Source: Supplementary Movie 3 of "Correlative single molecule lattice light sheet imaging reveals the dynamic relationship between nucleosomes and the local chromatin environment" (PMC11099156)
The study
The authors track single molecules in 3D in living cells while imaging the surrounding chromatin, to relate molecular motion to local chromatin density.

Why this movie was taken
It shows a non-interacting probe, HaloTag fused to a nuclear localization signal, in a Cos7 nucleus (no drug treatment is mentioned). Left: single HaloTag-NLS molecules (photoactivatable Janelia Fluor dye), 20 ms per frame. Middle: chromatin (SPY505 DNA stain), deconvolved. Right: the nucleus segmented by chromatin intensity into seven density classes; no colour key is given. Circles mark localized molecules and red lines their tracks; circle colour probably gives z relative to the focal plane. Printed clock 0 to 2480 ms. The printed Z goes from 536 to -536 nm, so the plane changes during the movie; apparently 25 frames per plane. Scale bar length not stated.

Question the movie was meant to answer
How does a small inert protein move in the nucleus, and does its motion depend on local chromatin density?

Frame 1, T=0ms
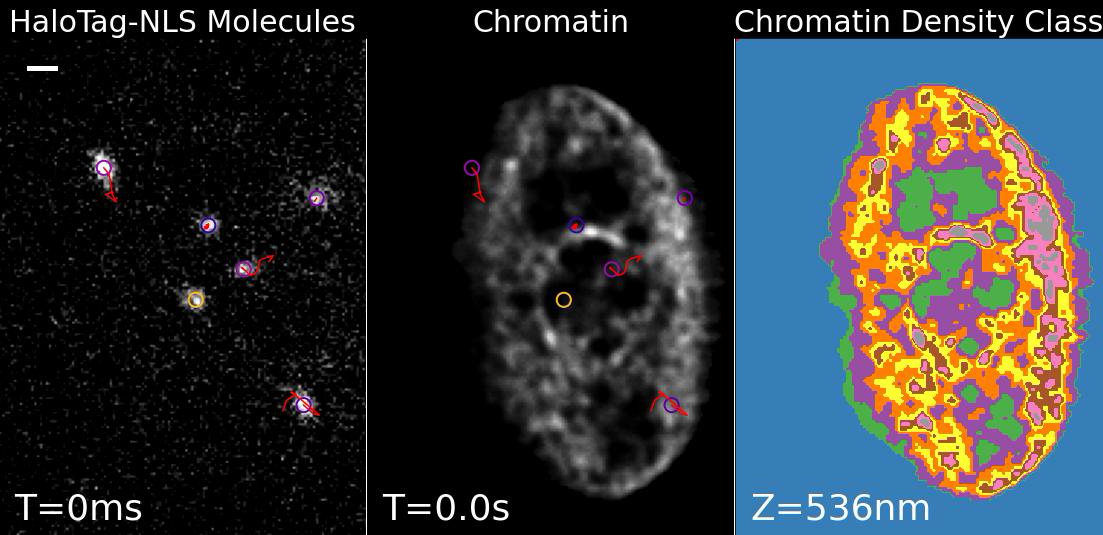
This is the nucleus of a living Cos7 cell, where DNA packed to very different degrees shares space with freely moving protein. The SPY505 stain shows dense chromatin lining much of one side of the nuclear edge and forming a bright bar beside large DNA-poor cavities. The rim is probably lamina-associated heterochromatin and the cavities probably nucleoli, with the bar as perinucleolar heterochromatin, though no nucleolar marker confirms this. The density map places its lowest class in the cavities and its highest along the rim and bar.

HaloTag-NLS is imported through nuclear pores but has no designed chromatin partner, so it should diffuse, slowed mainly by crowding and obstacles. It therefore gives a baseline against which nucleosome motion can be judged.

Only a few probes are photoactivated, so six separate molecules are detected here. One lies in the large central cavity, one in the weakly stained margin of the DNA-poor space below the bar and one at the end of the bar. The other three are near the nuclear edge, including one just outside the stained chromatin in this plane, whose smeared spot suggests movement within the 20 ms exposure. Some tracks extend well away from their molecules while the one at the bar is compact, which could mean brief confinement, a short track or movement in z. A single frame cannot link mobility to density.

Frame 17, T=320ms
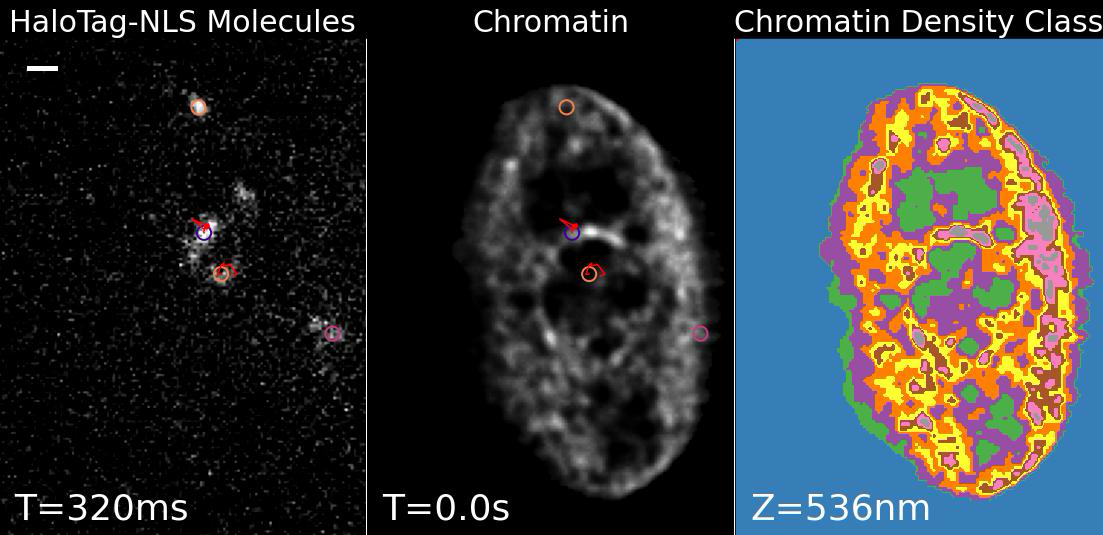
HaloTag-NLS molecules are moving and turning over quickly: of the six seen at the start, only the one at the end of the dense bar seems to persist to 320 ms. The others probably diffused out of the detection depth or bleached, while new ones were activated or drifted in. Several appear as broad, unlinked smears, as expected for free diffusion within a 20 ms exposure, so tracking favours slower molecules.

The molecule at the bar holds nearly the same spot through 240 ms, which makes brief confinement or a weak, nonspecific contact more likely than a merely short track. Its apparent excursion at 260 ms coincides with a second blurred signal alongside, so a linking error is possible.

The bar is not the only place where probes slow. The probe at the weakly stained margin just below it keeps its place from 0 to 140 ms, then its track jumps as other signals crowd in. Another, apparently at a different depth, takes short steps from that margin into the DNA-poor cavity from 180 to 320 ms. Slow motion is therefore not limited to dense chromatin. The chromatin image is still the 0.0 s one, so it cannot show whether chromatin moved.

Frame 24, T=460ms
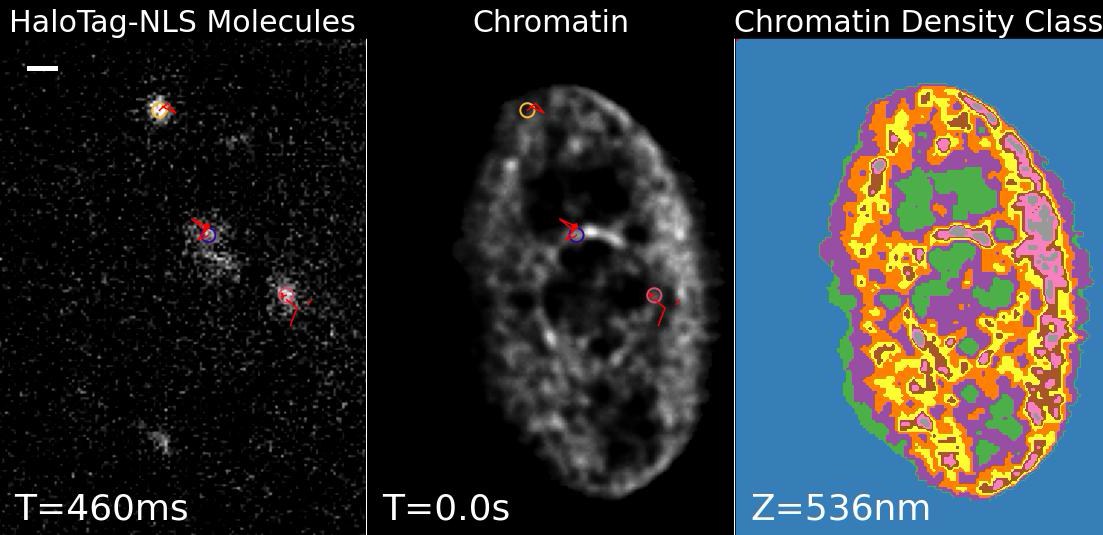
HaloTag-NLS keeps showing two behaviours: brief passages through the detection depth and a few local stays. Two molecules left of and below the dense bar are followed only from 340 to 380 and 340 to 360 ms, and both are gone by 400 ms, as is the one in the cavity; diffusion out of depth or bleaching would explain this. Broad smears still appear without circles, including one in the lower nucleus at 460 ms.

The molecule at the bar remains until 400 ms as a compact spot. Its signal at that spot then falls sharply by 420 ms, and the later, dimmer localizations lie a little below it beside a second smear, so they may reflect renewed mobility or a different molecule. Another probe stays close to the inner border of the dense rim from 340 to 460 ms, and one near the opposite edge, in weakly stained chromatin, from 400 ms. Local residence therefore occurs beside both dense and sparse DNA, probably through crowding or transient contacts.

The rim probe's drawn track reaches back to about 260 ms, so either one molecule has stayed near the rim for some 200 ms or the tracker joined two.

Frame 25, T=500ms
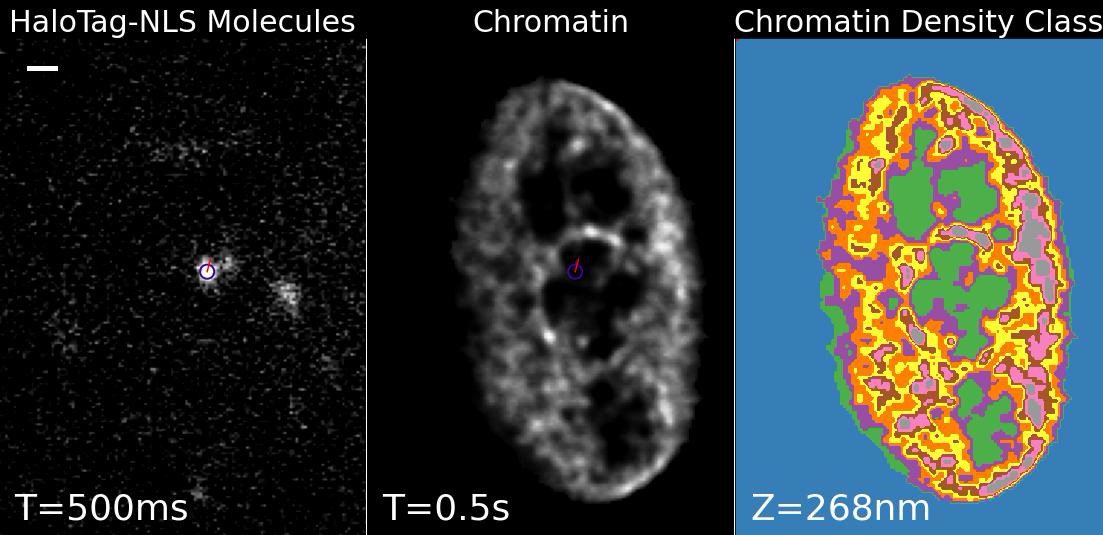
The imaged plane has moved 268 nm deeper into the z series, so the altered chromatin pattern shows a different slice of the nucleus, not DNA rearranging within 40 ms. Here the dense bar continues as an arc around the cavity below it, and the cavities look emptier of DNA. This strengthens the reading of nucleoli wrapped in perinucleolar heterochromatin, still without a nucleolar marker.

Only one HaloTag-NLS molecule is now localized, inside that DNA-poor cavity, so the inert probe can enter such compartments. It might be the probe from the bar or the neighbouring smear seen at 460 ms, but its short track does not connect to the bar. A broad signal persists, uncircled, near the rim probe's last position, which suggests that probe stays local if it is the same molecule.

The probe near the opposite edge is not localized here. The plane change alone is a weak explanation for such losses: in the paper's companion movie, histone H2B molecules that sit still nearly all remain visible across the same steps. Diffusion or bleaching is therefore more likely, though one missing frame does not tell them apart.

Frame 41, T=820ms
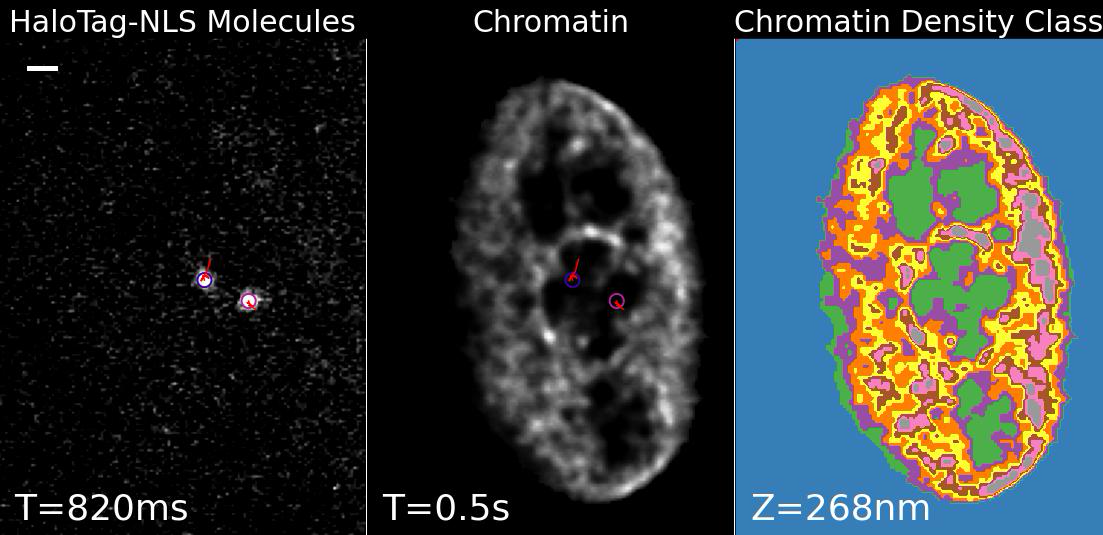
HaloTag-NLS now shows its longest stays inside the DNA-poor cavity below the arc, not in dense chromatin. The probe seen there at 500 ms barely moves through 820 ms, a second stays fixed in the same cavity from 540 ms, and a third holds just below the arc, in weak stain, from 520 to 700 ms. A freely diffusing protein this small should travel roughly a micrometre in 20 ms, so crowding alone, which I favoured earlier, is unlikely to hold one for 300 ms. The second and third scatter little more than chromatin-bound H2B does in the companion movie, so transient binding or trapping is more likely. If this is a nucleolus, the basic NLS may stick to its RNA or proteins, but nonspecific dye adhesion is also possible.

Between this cavity and the dense rim, the tracker links one probe with the earlier rim probe and follows it across the plane change until 780 ms. It wanders back and forth within a small area, so it is hindered rather than fixed. Much brighter, overlapping signals at 540 and 560 ms mean that two molecules may have been joined.

Probes on the opposite side come and go within a few frames, and smears remain unlinked. These lingering molecules are therefore probably a slow minority that tracking over-represents: in human cells Halo-NLS is overwhelmingly unbound, and motion blur inflates its apparent bound fraction (PMC5809147).

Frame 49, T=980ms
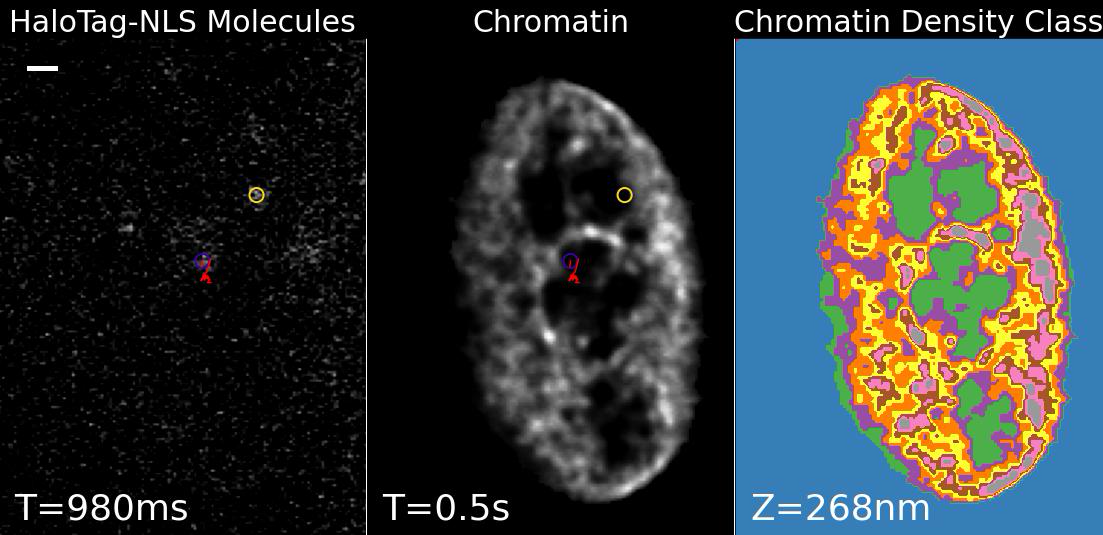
The long stays of HaloTag-NLS in the DNA-poor cavity end, one after the other. The probe nearer the arc is bright at 920 ms and gone from its place at 940 ms, after about 420 ms; the other is still compact and bright at 940 ms and gone at 960 ms, after about 400 ms. Because the second outlasts the first at undiminished brightness, a shared focus or illumination change is unlikely. Each vanishes between one frame and the next, which fits bleaching or release followed by fast diffusion, so these stays give only a minimum residence time.

A faint signal lies toward the arc at 960 and 980 ms on the first probe's track. It may be that probe loosened, but a second bright signal beside it at 920 ms makes a linking error possible.

Near the opposite edge, in moderately stained chromatin, another probe stays local from 840 to 920 ms; the faint localization at 960 ms sits apart from its track. Probes by the dense rim appear only briefly or as smears, and the 980 ms localization beside the upper cavity is barely above background. Slow and fast behaviour thus still occur in several environments, so density alone does not predict mobility here.

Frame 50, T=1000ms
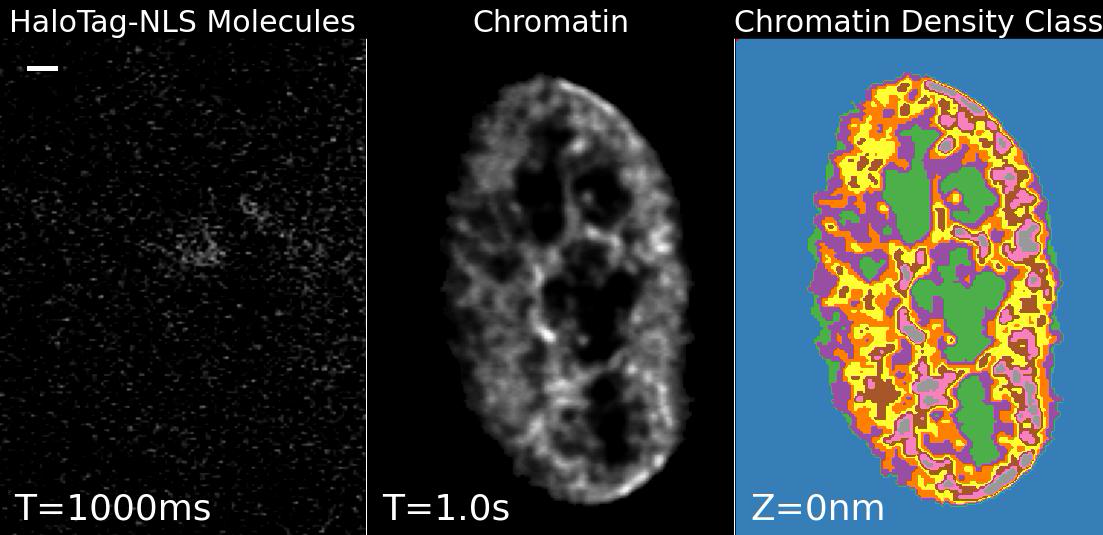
No HaloTag-NLS molecule is localized as the imaged plane moves another 268 nm, to Z=0. Instead, broad signal spreads around the upper part of the central DNA-poor cavity, where a probe was localized at 980 ms, with a smaller patch near the other last localization, in the upper cavity. These are probably probes moving within the 20 ms exposure, or several overlapping molecules. The plane change coincides with this, but a stationary molecule should stay visible across such a step, as nearly all H2B molecules do in the companion movie. The two faint localizations at 980 ms were not lasting stays, so this is not a release from binding.

The chromatin panel has updated to 1.0 s, and its differences mostly reflect the new slice. The arc is shorter and more broken, while a DNA strand running between the two upper cavities is clearer. The cavities, the dense patch on the central cavity's border and a small DNA spot inside it continue from the previous plane. They are therefore compartments with depth, which fits nucleoli edged by heterochromatin, still without a marker.

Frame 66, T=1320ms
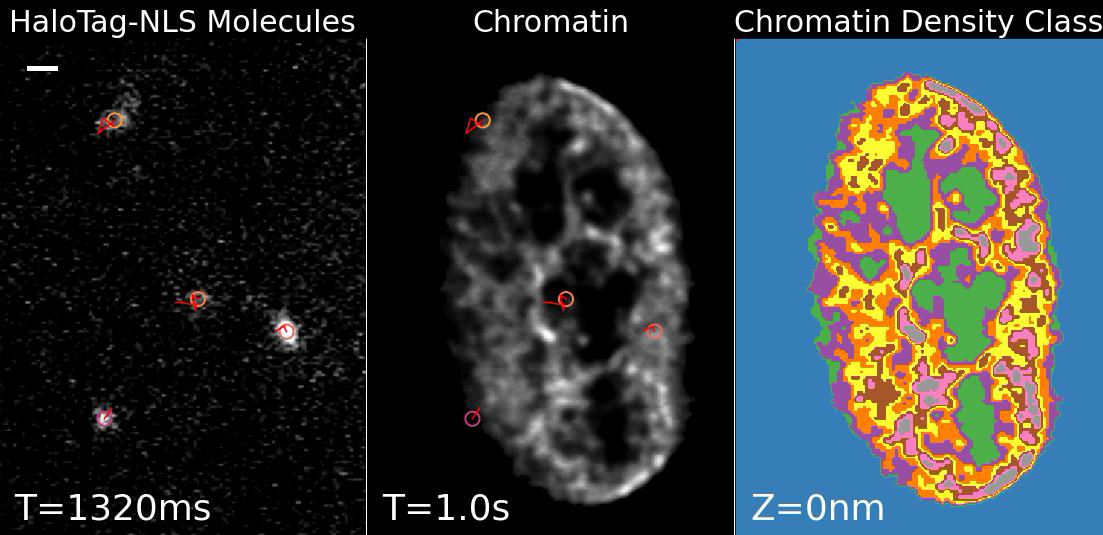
HaloTag-NLS slows down while the plane stays at Z=0, so this change in motion is not caused by a z-step. A probe steps down the DNA strand between the upper cavities from 1020 ms, each step about two thirds of the scale bar. From 1060 ms, at the top of the central DNA-poor cavity, it becomes a compact spot with shorter steps, and it reaches the cavity's chromatin border by 1140 ms. These short steps, far below free diffusion, suggest repeated weak contacts or trapping. A broad second signal beside the spot at 1120 ms could be another molecule, so the path may be mixed.

At 1180 ms two compact spots lie side by side, so at least two probes are present. One is at the chromatin border until 1200 ms, moves just inside the cavity by 1220 ms and holds there to 1320 ms; the other is lost after 1180 ms. Which of them continues the earlier track cannot be told.

Other probes linger briefly in chromatin left of the lower cavity and between the central cavity and the rim, while several appear only once. Those at the nuclear edge may lie above or below the stained slice. Slow motion again occurs in both sparse and denser DNA.

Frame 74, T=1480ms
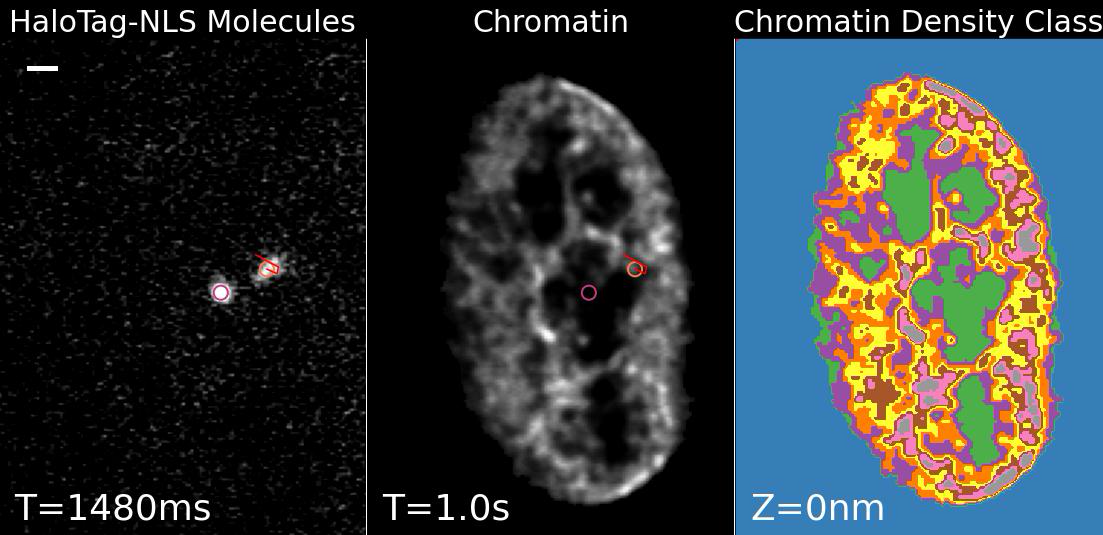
HaloTag-NLS goes from slow to mobile in one probe and perhaps the reverse in another, both around the central DNA-poor cavity at a constant plane. The bright probe in chromatin between this cavity and the rim stays local through 1340 ms, steps to the cavity border by 1380 ms, dims, and by 1460 ms is an unlinked smear near its last position. Bleaching of a single dye should be abrupt, so this gradual sequence better fits a weak contact loosening, though drift out of focus would also blur it.

Inside the cavity, a faint localization at 1440 ms and a smear at 1460 ms are followed by a bright compact spot about half a scale bar away at 1480 ms. This may be one probe slowing, although a new arrival is equally possible. A third probe takes short steps along the cavity's chromatin border from 1400 to 1480 ms.

The probe tracked inside the cavity blurs at 1340 ms and is lost by 1360 ms. Slow motion therefore looks transient, and occurs at and across the chromatin border rather than in one density class.

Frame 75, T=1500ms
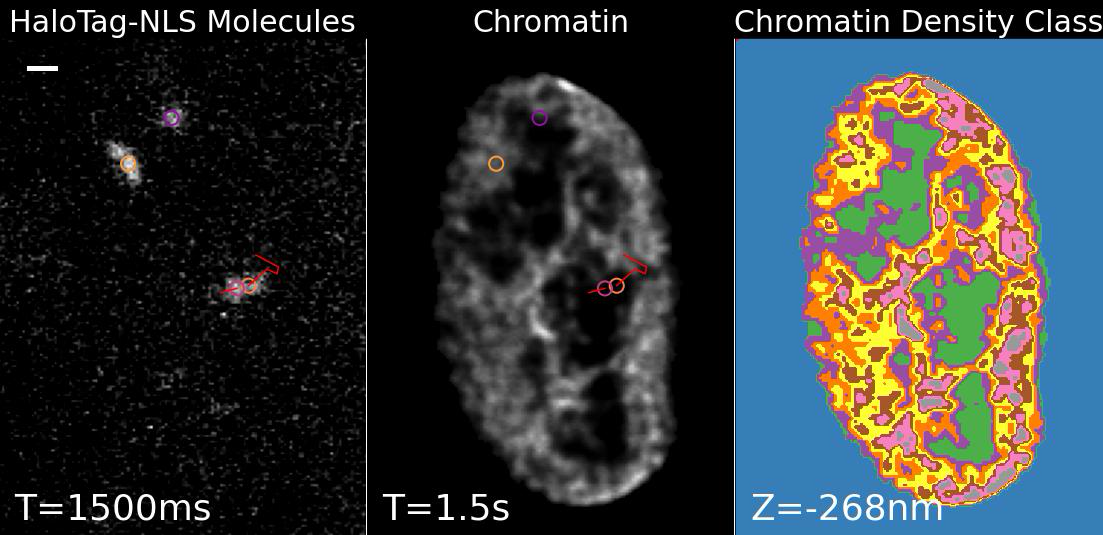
The two HaloTag-NLS probes at the central cavity appear to loosen together as the imaged plane moves another 268 nm. At 1480 ms one was compact inside the cavity and one sat at its chromatin border. Now their tracks converge inside the cavity on a single broad smear. A stationary molecule should survive such a step, as bound H2B does in the companion movie, so motion is a likelier cause than refocusing. Both may have become mobile, but one moving molecule, split into two localizations after the other was lost, would look the same. The convergence is therefore not evidence that they interact.

In chromatin near the opposite edge, a new probe leaves an elongated streak, as expected if it moves within the exposure. A fainter one appears in the upper cavity.

The stained edges have shifted while the dense patch on the central cavity's border stays put, so this probably reflects sloping nuclear sides rather than drift of the whole nucleus. The central and lower cavities persist at this depth, while the upper one opens into a broader DNA-poor region.

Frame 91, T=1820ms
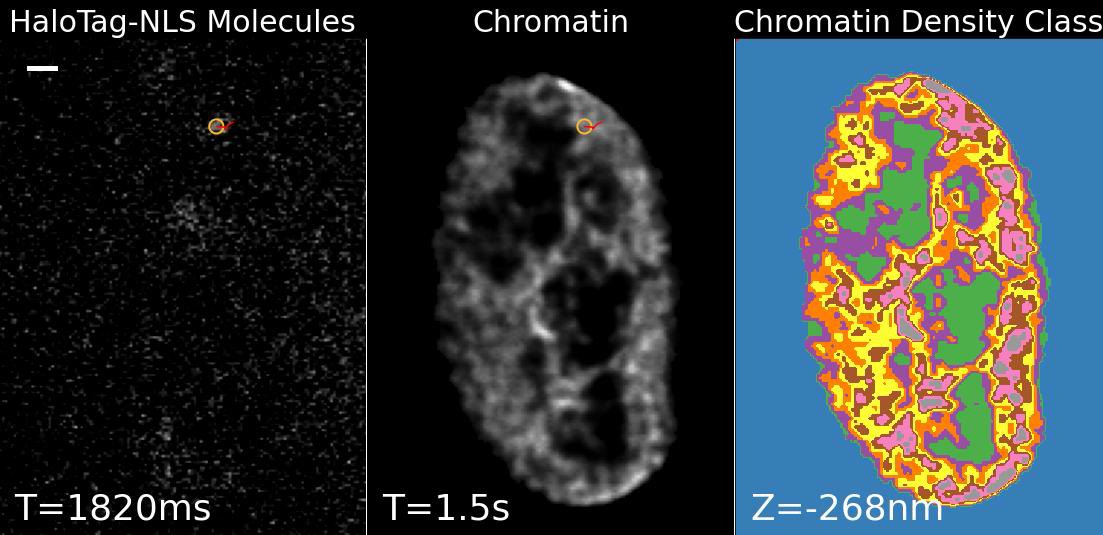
HaloTag-NLS turns over almost completely at constant focus. Both probes at the central cavity are gone by 1520 ms, so their convergence did not become a lasting stay. The longest activity shifts to the border between chromatin and the DNA-poor region on the side opposite the dense rim. There, a probe is localized on and off from 1540 to 1740 ms, shifting back and forth rather than sitting fixed. This suggests repeated weak contacts or hindered diffusion, although separate track pieces allow for several molecules.

Other probes pass along the chromatin at the top of the central cavity between 1600 and 1740 ms. One bright, unlinked spot appears on the cavity side of the dense border patch at 1720 ms but is absent at 1740 ms, so proximity to dense chromatin need not retain the probe.

By 1820 ms only a dim probe remains, in dense chromatin just inside the upper nuclear edge. It was already detected nearby at 1620 and 1680 ms and has kept to a small area in every frame but one since 1720 ms. Its weak signal makes that stay uncertain. A faint smear near a bright 1760 ms probe could be that molecule mobile or defocused. Chromatin is still the 1.5 s image.

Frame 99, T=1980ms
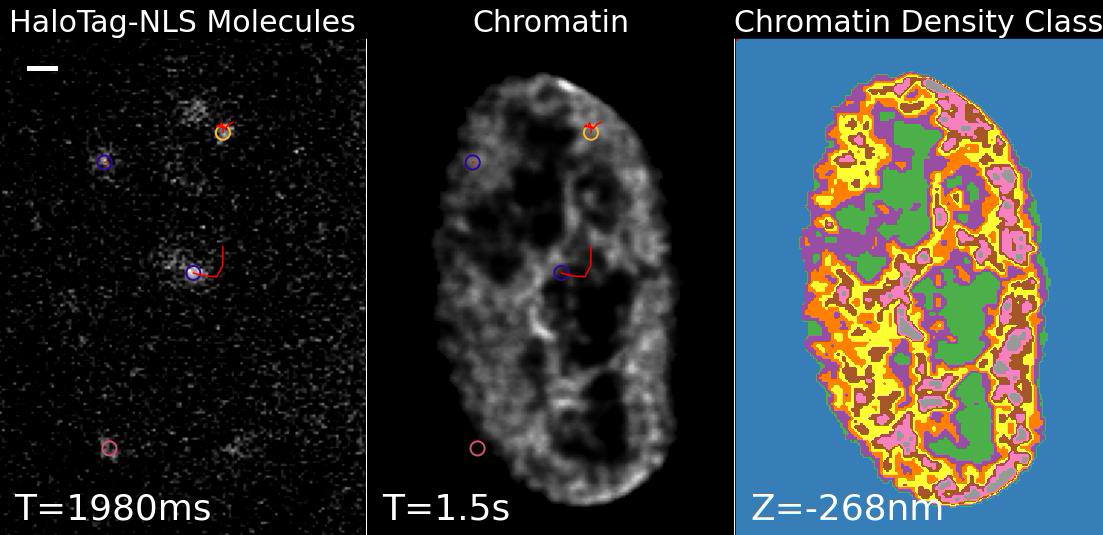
HaloTag-NLS again splits into a few lingering molecules and many passing ones, with focus unchanged. The dim probe in dense chromatin just inside the upper nuclear edge brightens from 1840 ms and holds almost the same place, shifting only slightly by 1980 ms. Its stay of at least 260 ms, which I called uncertain, is now credible and favours transient binding or trapping over crowding alone.

The smear beside the strand between the upper cavities becomes a compact spot at 1860 and 1880 ms and is broad again by 1900 ms. One probe slowing briefly would explain this, but so would movement through focus or a different molecule arriving.

Another probe takes larger steps from 1900 ms, from chromatin into the top of the central cavity and across to its opposite border by 1980 ms, suggesting hindered movement across a density boundary. Its double-lobed signal at 1920 ms may be two molecules. A bright probe lower in that cavity appears at 1920 ms and is gone by 1960 ms, so DNA-poor space does not always retain probes.

The 1980 ms localization outside the stained nucleus may be an unimported probe or free dye.

